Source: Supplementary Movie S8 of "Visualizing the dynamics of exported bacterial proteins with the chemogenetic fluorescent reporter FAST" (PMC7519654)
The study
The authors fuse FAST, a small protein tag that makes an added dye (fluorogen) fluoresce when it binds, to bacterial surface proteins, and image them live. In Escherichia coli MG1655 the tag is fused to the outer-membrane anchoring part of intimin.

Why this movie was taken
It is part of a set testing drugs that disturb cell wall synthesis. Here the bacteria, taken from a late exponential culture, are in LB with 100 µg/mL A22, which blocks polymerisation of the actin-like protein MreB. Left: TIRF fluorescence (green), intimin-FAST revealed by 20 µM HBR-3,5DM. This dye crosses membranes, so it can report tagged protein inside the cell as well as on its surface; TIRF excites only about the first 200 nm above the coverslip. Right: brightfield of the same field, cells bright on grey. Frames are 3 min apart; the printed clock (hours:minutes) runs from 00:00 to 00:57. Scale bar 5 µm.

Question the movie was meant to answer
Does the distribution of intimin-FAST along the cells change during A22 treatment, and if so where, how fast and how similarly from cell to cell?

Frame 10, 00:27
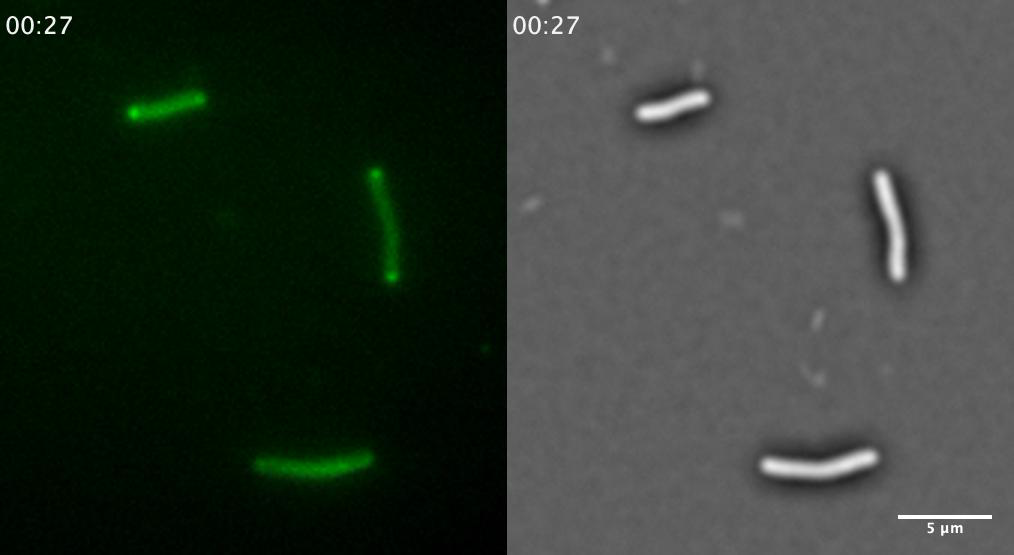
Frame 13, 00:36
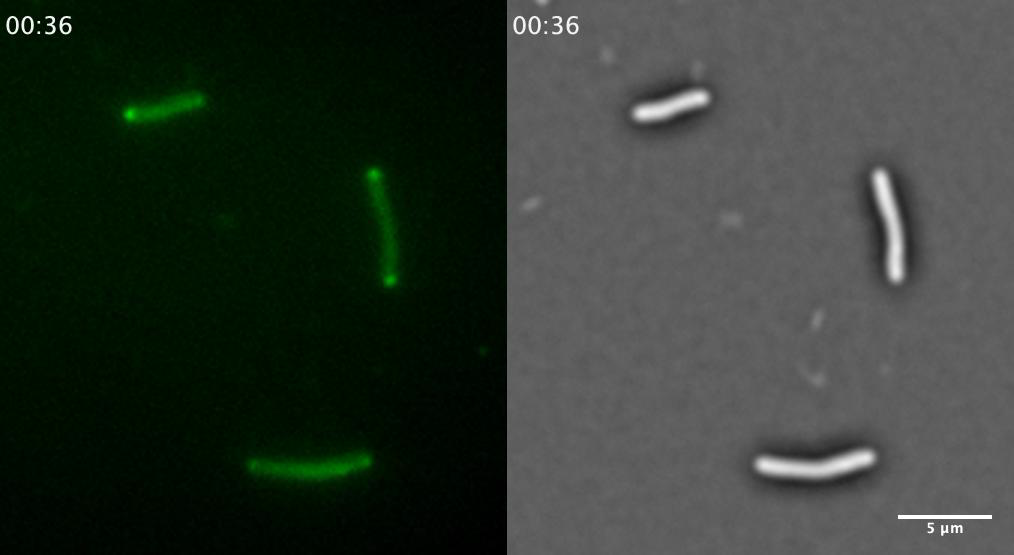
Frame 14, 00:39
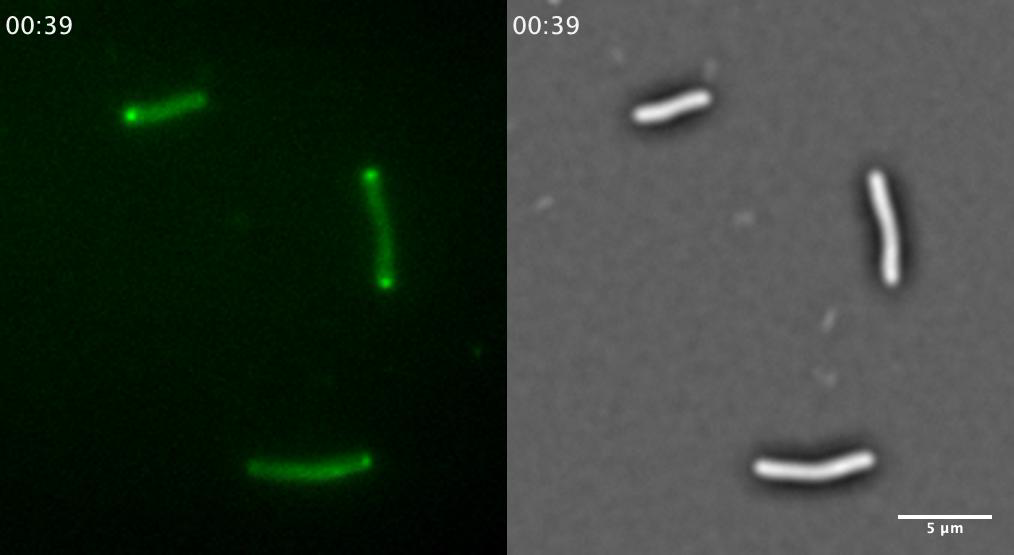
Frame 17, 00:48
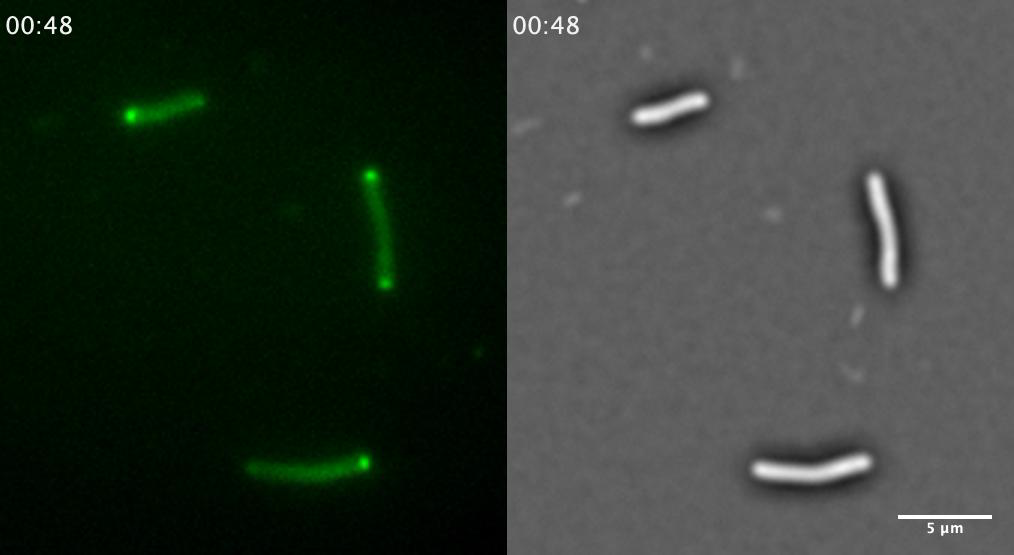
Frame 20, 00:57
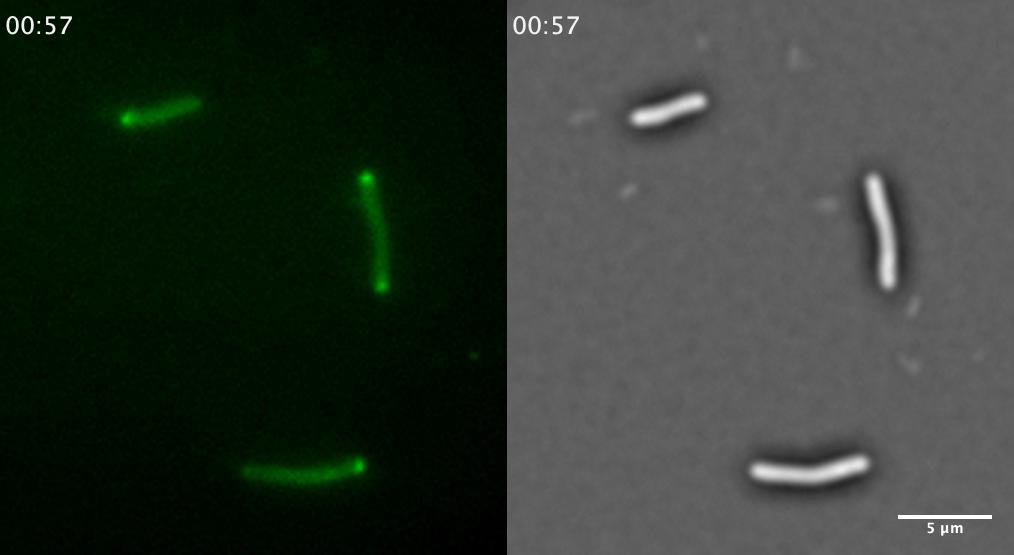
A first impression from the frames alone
A new compact polar focus of intimin-FAST appears and strengthens while the cell has almost stopped elongating. Frames: the long cell starts labelled along its body with no strong tip spot, shows a weak one at 00:33, and keeps one from 00:39, strongest at about 00:45-00:48. Its opposite tip stays unmarked and its length hardly changes. The mature foci are small and round rather than caps lining the pole. Established: outer-membrane protein barely diffuses and is carried poleward by growth, so growth this slow should not build a new focus. Inference: this may be a second process, such as local insertion or retention at the pole, or unexported or misfolded intimin-FAST collecting in the polar cytoplasm or periplasm. A change in TIRF contact remains possible, because the sample moves from 00:39.

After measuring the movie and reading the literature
Late polar spot of a surface-protein tag
In one of three drug-treated E. coli cells, a small bright spot of a tagged surface protein appeared at one end as the cell stopped lengthening; whether the protein sits in the outer membrane or is a clump inside the cell was not tested.

What cannot be settled comes first: no impermeant-dye image, z-stack, aggregate marker or synthesis block under A22 was found in the material opened, so the compartment and cause of the focus are untested.

What is seen: in 1 of 3 cells (1 of 6 poles) a new focus appears. The long cell has none at its right tip through 00:30, shows one weakly at 00:33, and keeps one from 00:39. The opposite tip stays dim. The cell lengthens from about 5.3 to 6.3 um and stops at about 00:36; all three cells stop within a few minutes of that. Measured against the neighbours' established foci, the new focus climbs from 0.22 to 1.22 in 9 min and then stays near 1.1, so its late fading is shared by the field. It is present before the sample shift at 00:39, and the body beside it does not brighten in step except at 00:48. A simple change of contact is therefore unlikely for this focus, but not excluded.

A second clue concerns another cell, again 1 of 3. In the dimmest cell the two polar foci trade brightness early: bottom bright at 00:03, bottom absent and top bright at 00:06, bottom bright again at 00:12. Over the first eight frames r = -0.94. Against a strong reading, I chose that window after looking, the relation is gone afterwards (r = +0.49), and sub-polar signal leans the same way as the tips (r = 0.75, changes of about 10%), which rocking or spot halo could give. If real, such exchange resembles IbpA foci moving from pole to pole at 2-min sampling more than nearly immobile outer-membrane barrels.

I favour an incompletely exported cluster settling at a pole, at about 45% (inference). The dye used reports total protein. Surface retention or a vesicle-like bleb remains at about 30%, because untreated colonies with the impermeant dye show some compact foci late.

The paper already reports progressive polar accumulation under A22, and Fig 5b shows a second focus arriving late. It also shows polar foci in untreated stationary cells, so growth arrest may be the trigger rather than MreB loss. Left as new are the timing and kinetics of one focus and the exchange in one cell. The three cells here differ in onset and number of marked poles, which sits poorly with 'homogeneous', but three cells cannot overturn a population statement. One- and two-pole aggregates are well described, so this is at most a new case of a known kind.

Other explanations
(1) Local insertion or retention in the outer membrane at the pole, or a vesicle-like bleb (the authors' suggestion for high mecillinam): about 30%. For: impermeant-dye foci in S1; abrupt spot in S6 beside the cell outline. Against: pole exchange in 1 of 3 cells, if real.
(2) TIRF contact, tilt or refocus: about 18%. For: common jump at frame 14 with the sample shift; sub-polar/tip asymmetry r = 0.75 in the dimmest cell, frames 1-8, although the changes are about 10% and may be spot halo; long-cell sub-pole 1.13 at frame 17. Against: the focus is already present at frame 12, its rise survives normalisation, and in the dimmest cell half-body right/left ratio does not follow tip exchange (r = -0.13).
(3) Poleward carriage of old outer membrane by growth: about 5%. Against: it fills after elongation stops and at one tip only.
Remainder unassigned. Separately, the trigger may be growth arrest rather than MreB loss: untreated colonies form foci on entering stationary phase.

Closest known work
PMC7519654 (opened; source) is nearest: same polar accumulation under A22, including a late second focus in Fig 5b. Left as new: only the kinetics of one focus, its timing against the growth plateau, and the exchange in one cell.
PMC2957392 (opened, passages): IbpA-YFP foci move pole to pole at 2-min sampling until joining an immobile PdhS aggregate; like the dimmest cell, different protein, no A22 in the passages.
PMC4123723 (opened, passages): aggregating GFP fusions become unipolar at slow and bipolar at fast expression, consistent with nucleoid occlusion; same one- or two-pole patterns, not a surface protein.
PMC5966378 (opened, passages): IpaC-DnaK complexes exchange between poles by FRAP; cites pre-secretion polar targeting of IcsA.
PMC6526709 (opened, A22 passages): in intracellular Shigella, A22 makes IcsA diffuse, the opposite direction.
PMC3636022 (opened, passages): aggregate localisation by diffusion and nucleoid crowding.
PMC9242858, PMC11912417 (abstracts only): older outer-membrane proteins move poleward or segregate with growth.

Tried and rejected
Mobile spot along the long cell's body: only a steady maximum near 0.75 of its length, probably contact geometry. Frame 13 weak spots at both tips (15 each): too faint to call hopping. Balance of focus gain against body loss: body falls 574 to 429 while the focus gains about 195 units (frames 13-17); bleaching and the frame-14 jump prevent a balance. Early flicker in the short cell: not used, because of clipping. That foci need A22: rejected, as untreated colonies form them late. That TIRF tilt is excluded: withdrawn after the sub-polar test gave r = 0.75.

